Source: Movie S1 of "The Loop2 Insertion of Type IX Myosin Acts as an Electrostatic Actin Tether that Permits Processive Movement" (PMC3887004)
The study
The authors purify the motor head of the single-headed myosin IX of C. elegans (Myo IX head), made in Sf9 insect cells, and use in vitro motility assays to test which parts of the head matter for how it moves along actin.

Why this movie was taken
Size exclusion chromatography separated the purified wild-type head into a multimeric fraction (1300 kDa or more) and a monomeric fraction, and each was tested alone in a filament gliding assay. This movie is the multimeric fraction, used at 20 nM. The biotin-tagged motor is applied to a coverslip coated with biotinated BSA and streptavidin; rabbit muscle actin filaments labelled with TRITC-phalloidin are then added, followed by 2 mM ATP, at 30 mM KCl. There are no cells. Bright signal is labelled actin; the myosin is not labelled. Single grey panel, fluorescence microscope with a TIRF objective. The printed clock (h:min:s) runs for about 5 min. Scale bar 10 µm.

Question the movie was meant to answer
Are actin filaments present on a surface treated with the multimeric fraction, and if so, what do they do over time?

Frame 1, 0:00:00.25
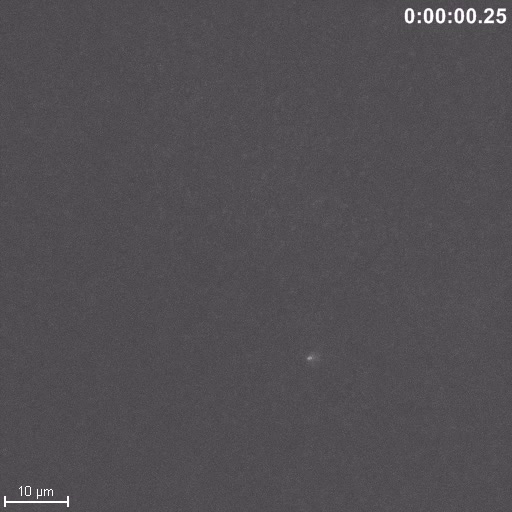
This is a purified system with two active parts: the *C. elegans* myosin IX head, tethered to the coverslip by biotin and streptavidin, and free actin filaments stabilised by TRITC-phalloidin. A working head binds actin, releases phosphate and then ADP as it swings its lever arm, and detaches when it binds new ATP. Because the heads are anchored, functional ones should capture filaments and make them glide. Class IX myosins are unusual in that a single head can move processively in other assays, probably helped by a large loop 2 insert that acts as an extra actin tether (PMC9775386). The multimeric fraction tests whether that behaviour could come from heads clustered together, or whether these complexes are instead aggregates that bind actin poorly or not at all.

At the start, the surface holds almost no actin. The only distinct signal is one compact spot about 1–2 µm across, with a faint haze on one side, which is probably a short filament or small actin clump held near the glass with part of it fluctuating farther out. Actin was added before ATP, so heads able to bind it tightly without nucleotide should already have collected filaments. The near-empty glass therefore hints that the unlabelled multimers are inactive or sparse, although filaments could also have let go when ATP arrived. One frame cannot show whether this actin is bound, gliding or just passing by.

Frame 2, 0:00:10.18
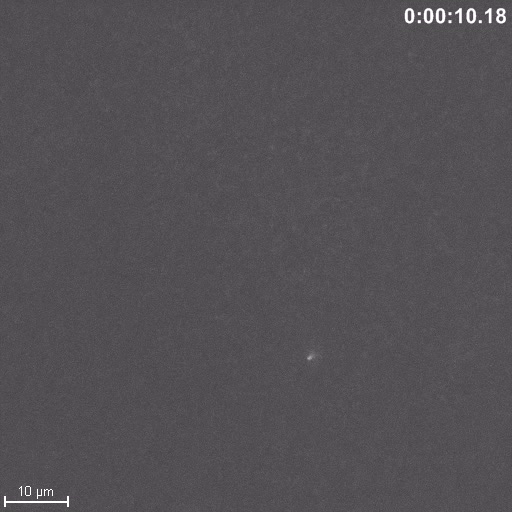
The one piece of actin on the glass is held at a single point rather than gliding or passing by. Its bright core stays in place to within a few tenths of a micron over 10 s, whereas a free filament this short would probably have diffused several microns or left the thin illuminated layer. The faint part has swung from a diffuse haze to a tail pointing obliquely away from the core, as expected if thermal motion moves an untethered end around a fixed attachment. That pivoting needs no power stroke. The anchor could be a multimer, but a non-specific contact or a stuck clump would look the same.

No other filament has landed, so the surface is still capturing almost no actin. Class IX myosins in other assays move at tens of nanometres per second, so 10 s is too short to exclude very slow gliding, but nothing here suggests it.

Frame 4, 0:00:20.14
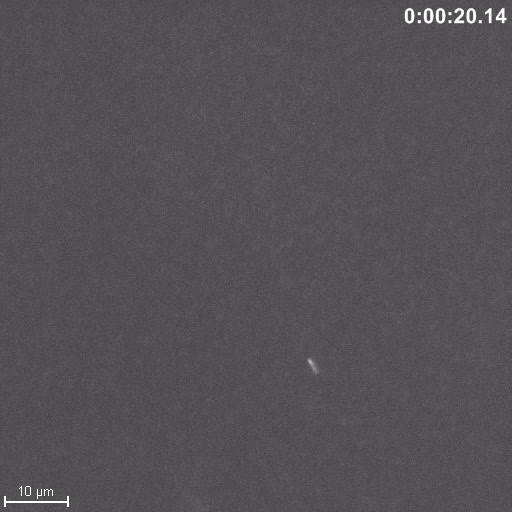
The actin is a single short filament held near one end, with the rest free to pivot like a stiff rod. It now appears as a straight rod about 2.5–3 µm long, far shorter than actin's known persistence length of roughly 10 µm or more. Its bright end remains within about 0.3 µm of the earlier anchor, while the free part has swung by roughly 100°. This makes the earlier idea of a compact actin clump unlikely.

The filament has not grown, since phalloidin-stabilised actin should hardly change length; more of it probably now lies in the thin illuminated layer. Its free end is dimmer and broader, consistent with thermal wobbling during the exposure.

Neither the swing nor the fixed end suggests gliding: several working heads would restrain pivoting and push the filament along its axis. One multimer or a non-specific contact could be the tether. No other filament has been captured.

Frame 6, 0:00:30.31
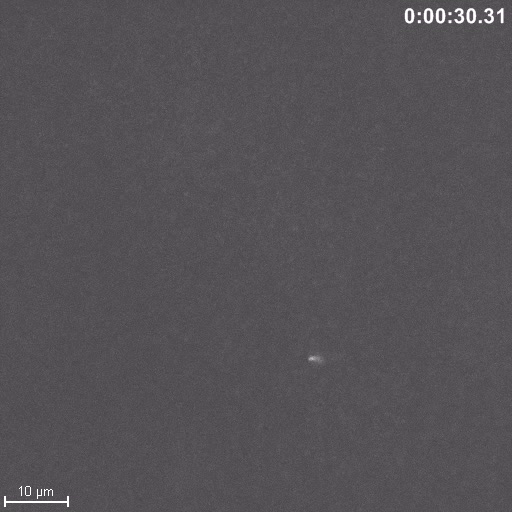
The short filament is still swivelling about one fixed attachment, and the multimers are not driving it along its axis. Its bright end has stayed within about 0.2–0.3 µm of the same place, while the free part has turned by roughly 50° and blurs into a fan, as an untethered end would when it wobbles during the exposure. Thermal motion is enough to explain this: a rod of about 3 µm tethered at one end should turn through large angles within seconds, so its orientation 10 s later is close to random.

If a motor at the anchor were walking along the filament, it would draw actin through the pivot and change the length of the free arm. That arm remains about 2.5 µm, slightly shorter only within the blur. At tens of nanometres per second, 30 s should have given roughly a micron of travel, so steady gliding at that speed now looks unlikely for this filament. No second filament has bound, so capture remains rare.

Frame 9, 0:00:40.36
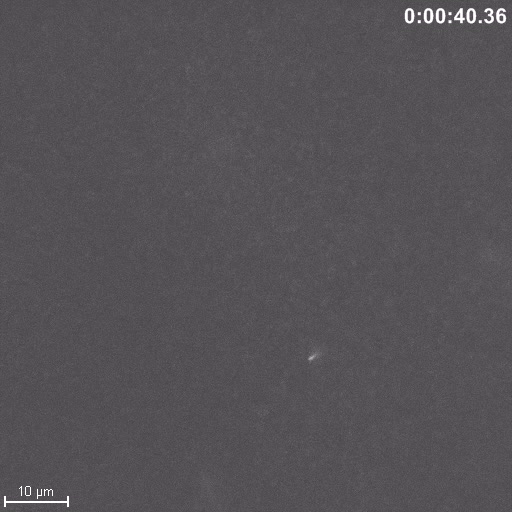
The same filament end remains attached while the rest keeps swivelling, so the tether has now outlasted 40 s in 2 mM ATP without driving visible gliding. The free arm has turned by about 40° and still spans roughly 2.5 µm, with its far end blurred by thermal wobble; the anchored end has not shifted measurably.

The tether's persistence says something about its nature. An ordinary single myosin head would let go within a fraction of a second of binding ATP, so a simple cycling head is unlikely to hold actin this long. The anchor could be a damaged, ATP-insensitive head, several heads in one multimer, the extra actin contact in loop 2, or a non-specific bond to the coated glass; the unlabelled motor leaves these unresolved.

Other actin is probably close by. Three separate dim patches, each several microns across, have appeared elsewhere in the field; they lack any sharp end, as expected of filaments drifting a little deeper in solution. If so, actin is available but the surface is not capturing it.

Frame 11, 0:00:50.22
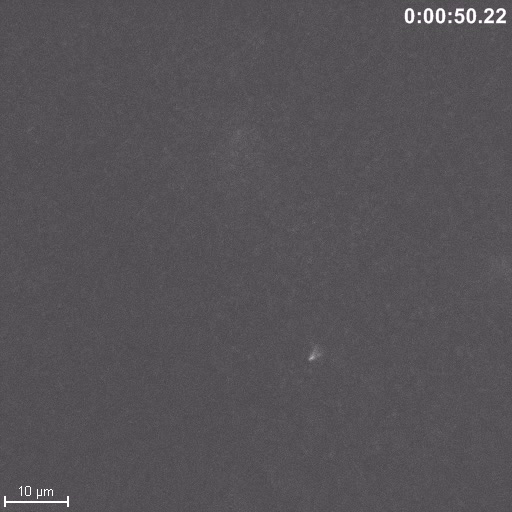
The filament is still held at one end and wobbling thermally, with no sign that the motor has moved it along its axis after 50 s in ATP. Its attached end has stayed put to within about 0.2 µm, and the free arm still reaches about 2.5 µm, so no actin has been drawn through the tether.

The free arm now spreads into a two-lobed fan roughly 40° wide, probably because it visited both orientations during one exposure; a second filament sharing the anchor could look similar. Its average direction has changed by only about 10–15°, less than in earlier intervals. That could be chance, or an extra weak contact near the anchor could be restricting the swing. Neither requires a power stroke.

Nothing else has bound. Two of the three dim patches seen at 0:00:40 have shifted by about 2–3 µm, and the third has gone. They are probably filaments diffusing past above the glass, because gliding that far in 10 s would need 200–300 nm per second and they show no sharp, fixed end. Actin is therefore probably nearby, but the surface still shows little ability to recruit it.

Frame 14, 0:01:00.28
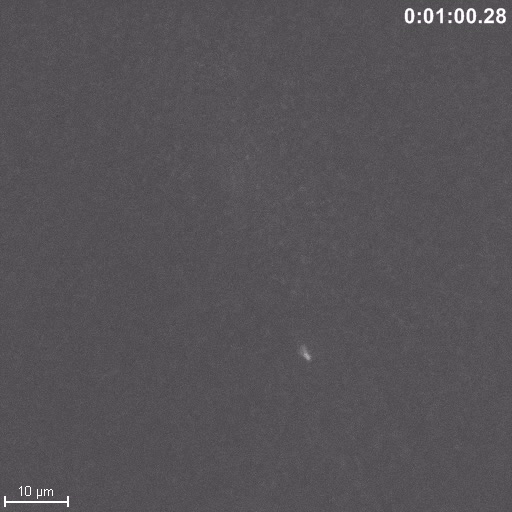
The filament is again pivoting widely about the same end, so its attachment behaves like one flexible point that holds actin without moving it. The free arm has swung by about 70–80°, yet the anchored end remains within about 0.2 µm and the arm is still about 2.5 µm long. This weakens my suggestion that an extra contact was restricting the swing. A single broad arm also makes a second filament at the anchor less likely.

In other gliding assays, a filament held by one processive motor also swivels about a point, but it slides through that point as the motor steps. Here only the swivelling is present after a minute in ATP. Because the tether sits at the filament's end, a motor that had already walked there and stalled before recording is possible; an inactive or non-specific attachment is also possible.

Of the two dim patches away from the filament, one has gone and the other has shifted by about 6–7 µm, as a diffusing filament could. Neither became a captured filament, so binding remains very rare.

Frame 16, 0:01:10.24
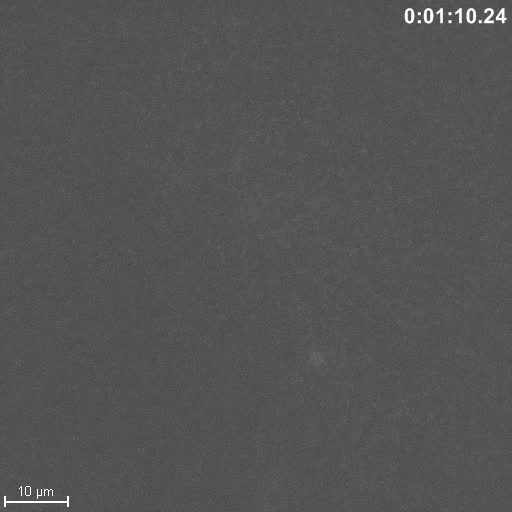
The filament's hold on the glass has loosened, and it has probably just let go. The bright end that stayed fixed for a minute is gone, leaving a faint, rounded haze about 2 µm across, centred roughly 1.3 µm from the old anchor. Actin whose fixed end has left the thin illuminated layer and is tumbling during the exposure would look like this. The filament's brightness had varied as it tilted but showed no decline over the minute, so the sudden dimming argues against gradual bleaching.

A released filament this size should diffuse a few microns within 10 s, so detachment was probably recent. Alternatively, it is still tethered by a longer, looser link and tilted up into solution, since the haze reaches back toward the anchor.

The displacement is not evidence of gliding, because the filament blurred and left the surface rather than sliding along its axis. If it did release, the bond lasted at least 60 s but was reversible, and the surface is now left with no firmly bound actin.

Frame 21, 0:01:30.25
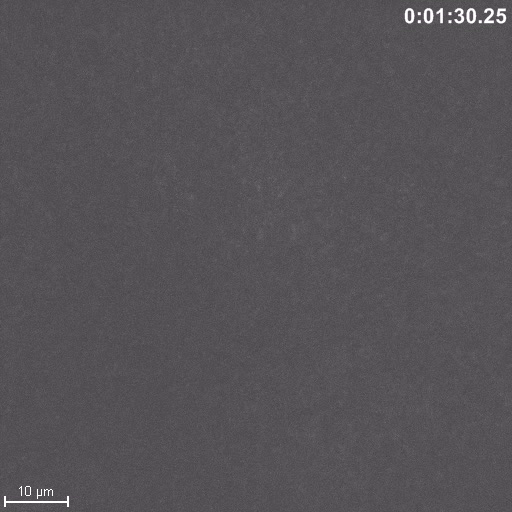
The filament has left the glass and has not been recaptured. Its last haze was already gone by clock 0:01:20 and is still absent at 0:01:30, which favours detachment over my alternative of a longer, looser tether, since a tethered filament would probably have swung back into the thin illuminated layer in at least one of these views. Bleaching is unlikely to erase so quickly a filament that carries many TRITC-phalloidin molecules and had stayed bright for a minute.

A coating dense in active heads would probably have caught the filament again within a micron or so of its release point, especially as class IX heads in other work hold actin unusually tightly even in ATP. Instead, only faint specks near the noise level remain, none of them a resolvable filament. The multimers therefore seem either unable to bind actin or too sparse on the glass; with unlabelled motor and little visible actin in solution, this movie alone cannot say which.

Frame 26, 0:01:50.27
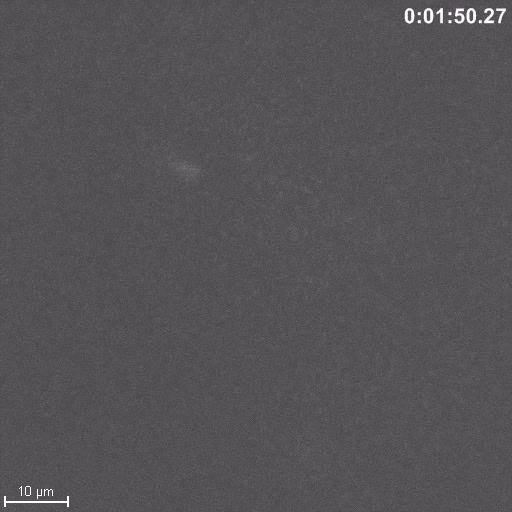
Actin is still present in solution, and a piece of it has now come close to the glass without clear evidence of being captured. A diffuse patch roughly 4 µm long has appeared where nothing comparable was visible at 0:01:40. It lacks the bright, sharp end of the earlier tethered filament, so it is probably a filament tumbling by diffusion at the edge of the illuminated layer. It could be the released filament returning or a different one, and a first loose contact with the surface cannot be excluded from one view.

This slightly weakens lack of actin as the explanation for the empty surface, although encounters still look rare. One very faint speck seems to recur in the same place over these 20 s; if real, it may be a stuck actin fragment or dye, and it does not glide. Neither signal shows the multimers binding actin productively or moving it.

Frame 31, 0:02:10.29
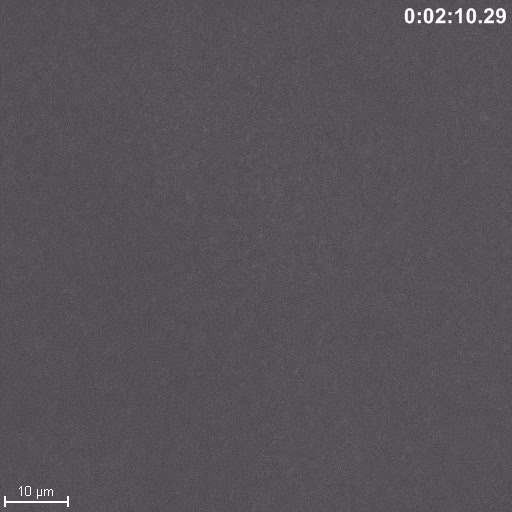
Actin is still reaching the surface but is not being kept there. The diffuse filament near the glass at 0:01:50 had gone by 0:02:00 and has not returned, so it was a passing encounter or a contact lasting less than about 20 s, not stable capture. At 0:02:00 a much fainter smudge, probably actin, showed about 45–50 µm away, and it too is gone now. Diffusion should carry a filament of a few microns less than about 10 µm in 10 s, so this was probably a second piece.

Two visits without retention shift the balance further from lack of actin toward a surface with little actin-binding capacity. The multimers could be aggregates with buried or misfolded actin-binding sites, or could have tethered poorly to the streptavidin; the unlabelled motor hides which. The very faint recurring speck has kept the same place since 0:01:30, so it may be a stuck actin fragment or dye rather than noise. It is too small to show a filament's shape and it does not glide. With no bound filament that can be followed, gliding cannot be tested here.

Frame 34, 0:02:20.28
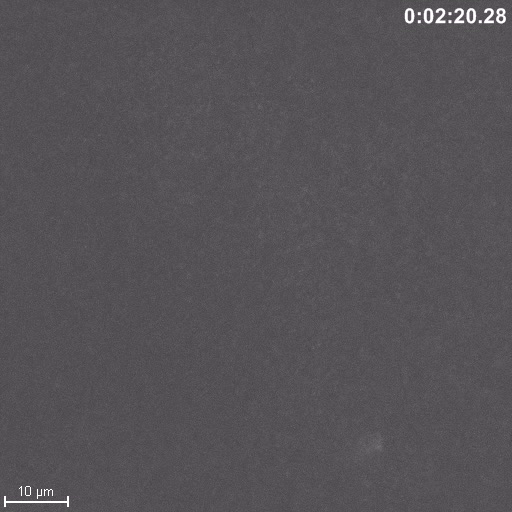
Actin has again reached the glass, the third such visit since the tethered filament let go, and whether the surface will hold it is not yet clear. It shows as a diffuse patch about 3–4 µm across where there was nothing distinct at 0:02:10. That fits a filament of a few microns tumbling by diffusion at the edge of the illuminated layer during the exposure. It lies about 12 µm from the smudge seen at 0:02:00, a distance such a filament could diffuse in 20 s, so it may be the same piece returning rather than a new one.

One side of the patch is somewhat brighter, so part of the filament may lie closer to the glass. This could be a first contact at one end, but the earlier tethered filament had a much sharper and brighter anchor, so passing by seems more likely. A captured filament should stay at this spot in the next view, while a free one should move away or vanish.

The arrival again argues that actin is available, though scarce. With views 10 s apart, briefer encounters would mostly be missed, so the number of visits is a minimum even if the number of filaments is smaller. No filament is gliding.

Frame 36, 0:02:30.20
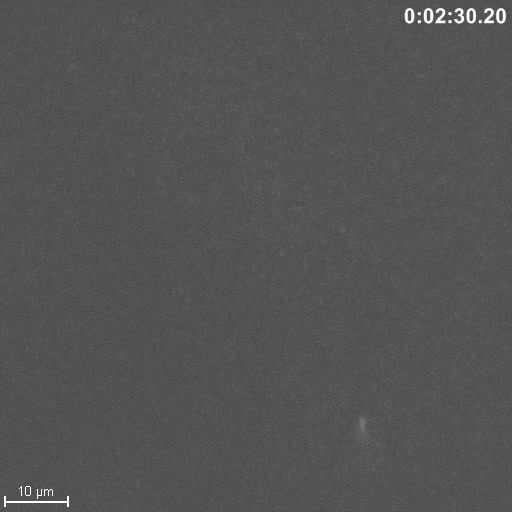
A filament of actin is still near the glass, but it was probably not captured at 0:02:20, because its signal has shifted rather than stayed at one spot. The brightest part now lies about 3–4 µm from where it was, close to what diffusion would give a short filament in 10 s. Gliding would require roughly 350 nm per second, well above the tens of nanometres per second known for class IX motors, so a power stroke is an unlikely cause. It could be the same filament or another one.

The actin has settled closer to the glass: the earlier diffuse patch is replaced by a sharper streak about 2 µm long, with a faint tail reaching back toward the earlier position. This may be a filament newly caught near its bright end with the rest tilting into solution, or one only briefly aligned during the exposure. Pivoting about a shared, dim contact also cannot be excluded. A bright end that stays put would show capture.

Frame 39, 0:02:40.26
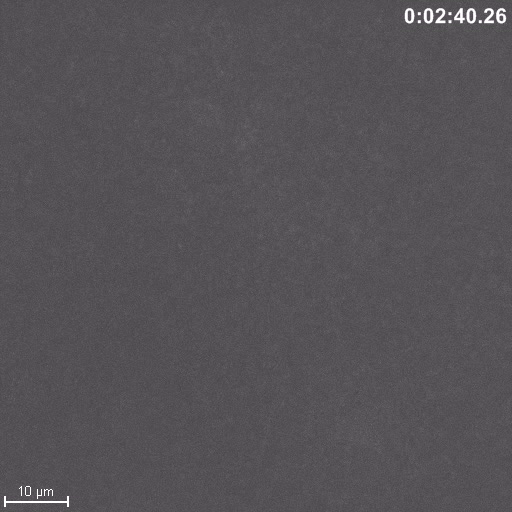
The actin near the glass was not held in place: by 0:02:40 the streak has given way to a dim, broad haze whose centre is only about 1.5 µm from where the streak lay. The filament has most likely not gone far but has drifted back into solution and is tumbling at the edge of the illuminated layer, because a caught one should have kept a bright end in place, as the first filament did for a minute. Bleaching is unlikely to cause such dimming within 10 s. A brief bond that formed and broke between views, or a loose tether with the filament tilted up, remains possible, but no fixed point identifies one.

The streak therefore looks more like a filament momentarily aligned close to the glass than a new capture. Lasting retention needs either one long-lived bond or enough heads that some hold actin while others detach in ATP, and this surface seems to provide neither here. Inactive multimers and sparse tethering both still fit. With no bound filament, there is again nothing the motors could be gliding.

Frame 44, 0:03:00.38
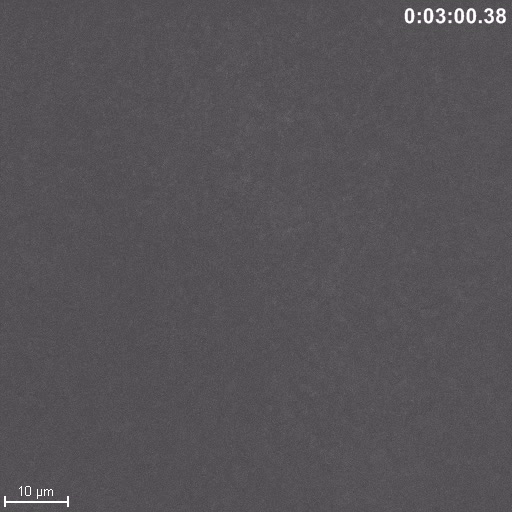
The surface still holds no actin: no filament is resolvable at 0:02:50 or 0:03:00, and the very faint haze left at 0:02:40 has gone. The remaining mottling changes from one view to the next and is no stronger than background noise, so I would not count it as another actin visit.

What stands out is the lack of accumulation. Heads that hold actin through ATP turnover should gather filaments as more diffuse in, yet nearly two minutes after the first filament was lost, none has visibly replaced it for long. Bleaching is a poor explanation, because filaments arriving from solution would bring fresh dye. The quiet interval itself says little about binding strength, since no actin was seen to meet the glass. With the earlier failed visits, it still fits multimers that bind actin poorly or are sparsely tethered, with scarce actin probably contributing. Gliding remains untestable without a bound filament.

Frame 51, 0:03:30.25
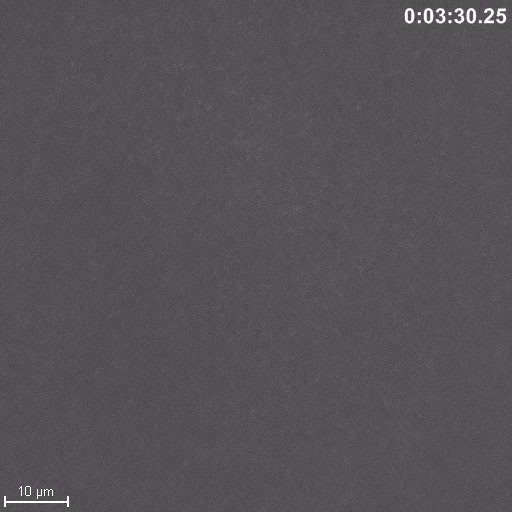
The surface remains without stably bound actin, and no filament glides. Actin has nevertheless made faint, brief approaches. At 0:03:20 a dim patch about 3 µm wide lay partly outside the field, and elsewhere a compact spot little more than a micron across stood slightly above the background. Neither was present at 0:03:10, and neither persists as a clear signal at 0:03:30. The patch is probably a filament diffusing past the glass; the spot could be a short piece of actin or the tip of a tilted filament, but it is too small to identify.

The last clearly resolved filament was the streak at 0:02:30, a full minute ago, so encounters near the glass are rare and mostly faint. They add little about how strongly the multimers bind actin, because such dim signals may not have touched the surface at all. They do show that no stable population of filaments is building up in ATP. Poor actin binding by the multimers and sparse tethering both remain possible. The monomeric fraction, tested with the same actin, would show whether actin supply is the limit.

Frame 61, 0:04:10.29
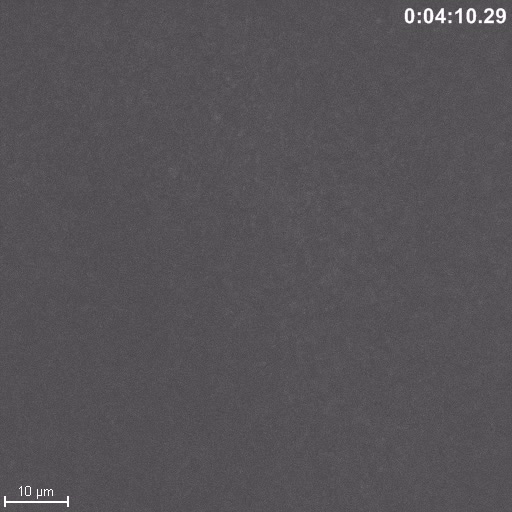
The surface still captures no recognisable filament, and nothing glides. At 0:03:40 a compact spot about 1.5 µm across appeared and was gone by 0:03:50. It was probably a short piece of actin, or the end of a tilted filament, passing through the illuminated layer, because a tethered piece should have stayed. At 0:04:10 a much fainter speck can be seen that was already at the same place at 0:04:00. It may be a stuck actin fragment or dye; it is too small to show a filament's shape, and it does not move as gliding actin would.

No extended filament has been resolved for about 100 s, whereas roughly three visits came in the 80 s after the tethered filament let go. I said such a gap could be chance; the small, brief signals since then suggest that some actin still comes near the glass, but three visits give only a rough rate. Longer filaments may have become scarcer, perhaps by sticking elsewhere in the chamber, or slight focus drift may be hiding faint passers-by.

The interval therefore confirms that no filaments accumulate in ATP, but it adds little to the choice between multimers that bind actin poorly and multimers sparsely tethered to the glass.

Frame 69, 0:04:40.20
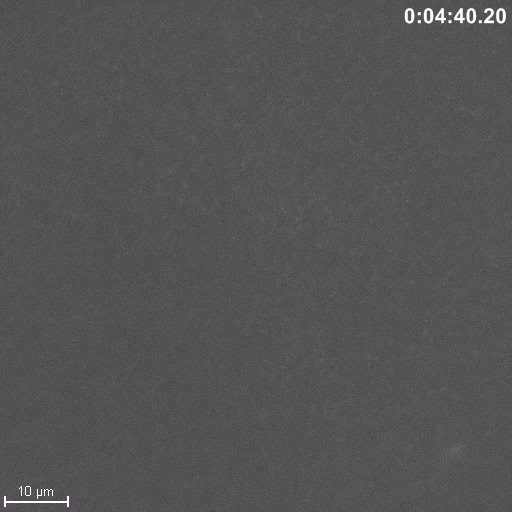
Actin has reached the surface again, and the filament is probably drifting in solution rather than being carried by motors. Nothing was there at 0:04:20. At 0:04:30 a faint, slightly curved streak about 7 µm long lay near the glass, and by 0:04:40 it had become a dim patch about 4 µm long, centred some 6–7 µm away and pointing in a different direction. Gliding would need about 650 nm per second, far above class IX speeds, whereas diffusion can carry a filament this long that far in 10 s.

The streak is more than twice the length of the first tethered filament, so it is probably a different one. Its arrival, two minutes after the last clearly resolved filament, shows that the supply had not run out and that focus drift had not hidden everything.

The patch lies within about 2 µm of one end of the earlier streak, and a faint tail reaches toward it, so a brief tether there is possible, but no sharp, bright anchor marks it. The surface still shows no stable capture.

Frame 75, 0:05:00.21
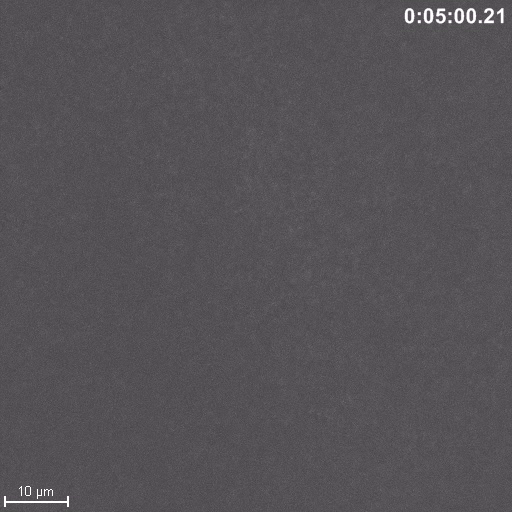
The last visiting filament was not captured either, and the recording ends with no recognisable actin on the glass. At 0:04:50 the elongated patch had become a dim, compact spot 1.5–2 µm across, about 4 µm away, and by 0:05:00 it had gone. The filament probably diffused, tilting so that only part lay in the thin illuminated layer, then left; a different piece of actin is possible. Gliding would need nearly 400 nm per second, and a lasting tether should have kept one point fixed. The faint specks now 15–20 µm away are too close to noise to count.

Over five minutes in ATP, the surface held one filament for about a minute without moving it, let several others pass, and accumulated none. The multimeric fraction therefore supports no visible gliding here, probably because its heads bind actin poorly or are scarce on the glass. The monomeric fraction is needed to show whether single heads do better and to rule out a limiting actin supply.

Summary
Myosin IX heads in the multimeric fraction were meant to be anchored to the coverslip by biotin and streptavidin. Working heads would capture actin filaments and, by cycling through ATP, push them along their axes. This surface captured almost none. From 0:00:00 to 0:01:00, one filament about 2.5–3 µm long was held near one end. Its free arm swung through large angles, as thermal motion would produce, while the attached end stayed within about 0.2–0.3 µm and the arm kept its length, so nothing drew actin through the tether. At 0:01:10 the fixed end had gone and only a haze remained; by 0:01:20 the filament had probably diffused away. Dim, drifting patches at 0:00:40–0:01:00 were probably other filaments passing above the glass. Clearer actin came near it at 0:01:50, 0:02:20–0:02:40 and 0:04:30–0:04:50, with fainter, brief signals at 0:02:00, 0:03:20 and 0:03:40. Each shifted as diffusion would allow, or vanished, within about 20 s. No filament accumulated, and the movie ended at 0:05:00 with no recognisable actin on the glass.

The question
Very few filaments are present, and none glides. The only stable one swivels about a fixed end for about a minute (0:00:00–0:01:00) and is then lost (0:01:10–0:01:20). Later filaments pass without lasting capture (0:01:50, 0:02:20–0:02:40, 0:04:30–0:04:50), and the surface is otherwise nearly empty, as at 0:03:00 and 0:05:00. For this field, the movie answers the descriptive question clearly: the multimeric fraction retains almost no actin and moves none. The study's companion movie of the monomeric fraction, also at 20 nM, looks quite different: a field of similar size holds roughly 1.2 mm of filament in total from start to end, and short filaments glide at about 60–90 nm per second. That makes a general failure of the assay, or actin too scarce to be caught, an unlikely explanation if the same actin was added to both. The cause is answered only partly: poor actin binding by aggregated or misfolded heads and sparse tethering of the multimers both remain possible, because the motor is unlabelled.

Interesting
1. One attachment outlasted a minute in 2 mM ATP, far longer than an ordinary cycling head should hold. It could be a damaged head, a multimer, a loop 2 contact or non-specific sticking. I am confident of the attachment, but not of its cause. Motor-free and loop 2-deleted surfaces, with many events timed at several ATP concentrations, would test this.

2. The filament was held near its end. A motor that walked there and stalled before recording is possible, but one case could be chance. Polarity-marked filaments, recorded from the moment they land, would show whether one particular end is held and whether sliding comes first.

3. Actin approached the glass several times without being retained, which suggests low binding capacity more than a lack of actin. Actin was also added before ATP, so the almost empty glass in the first view hints that the multimers bound little even without ATP, unless filaments let go before recording began. I am moderately sure, because visits were few and views were 10 s apart. Faster imaging would catch brief contacts; labelling the motor would measure its density; and recording before ATP is added would show whether the multimers can bind actin at all.

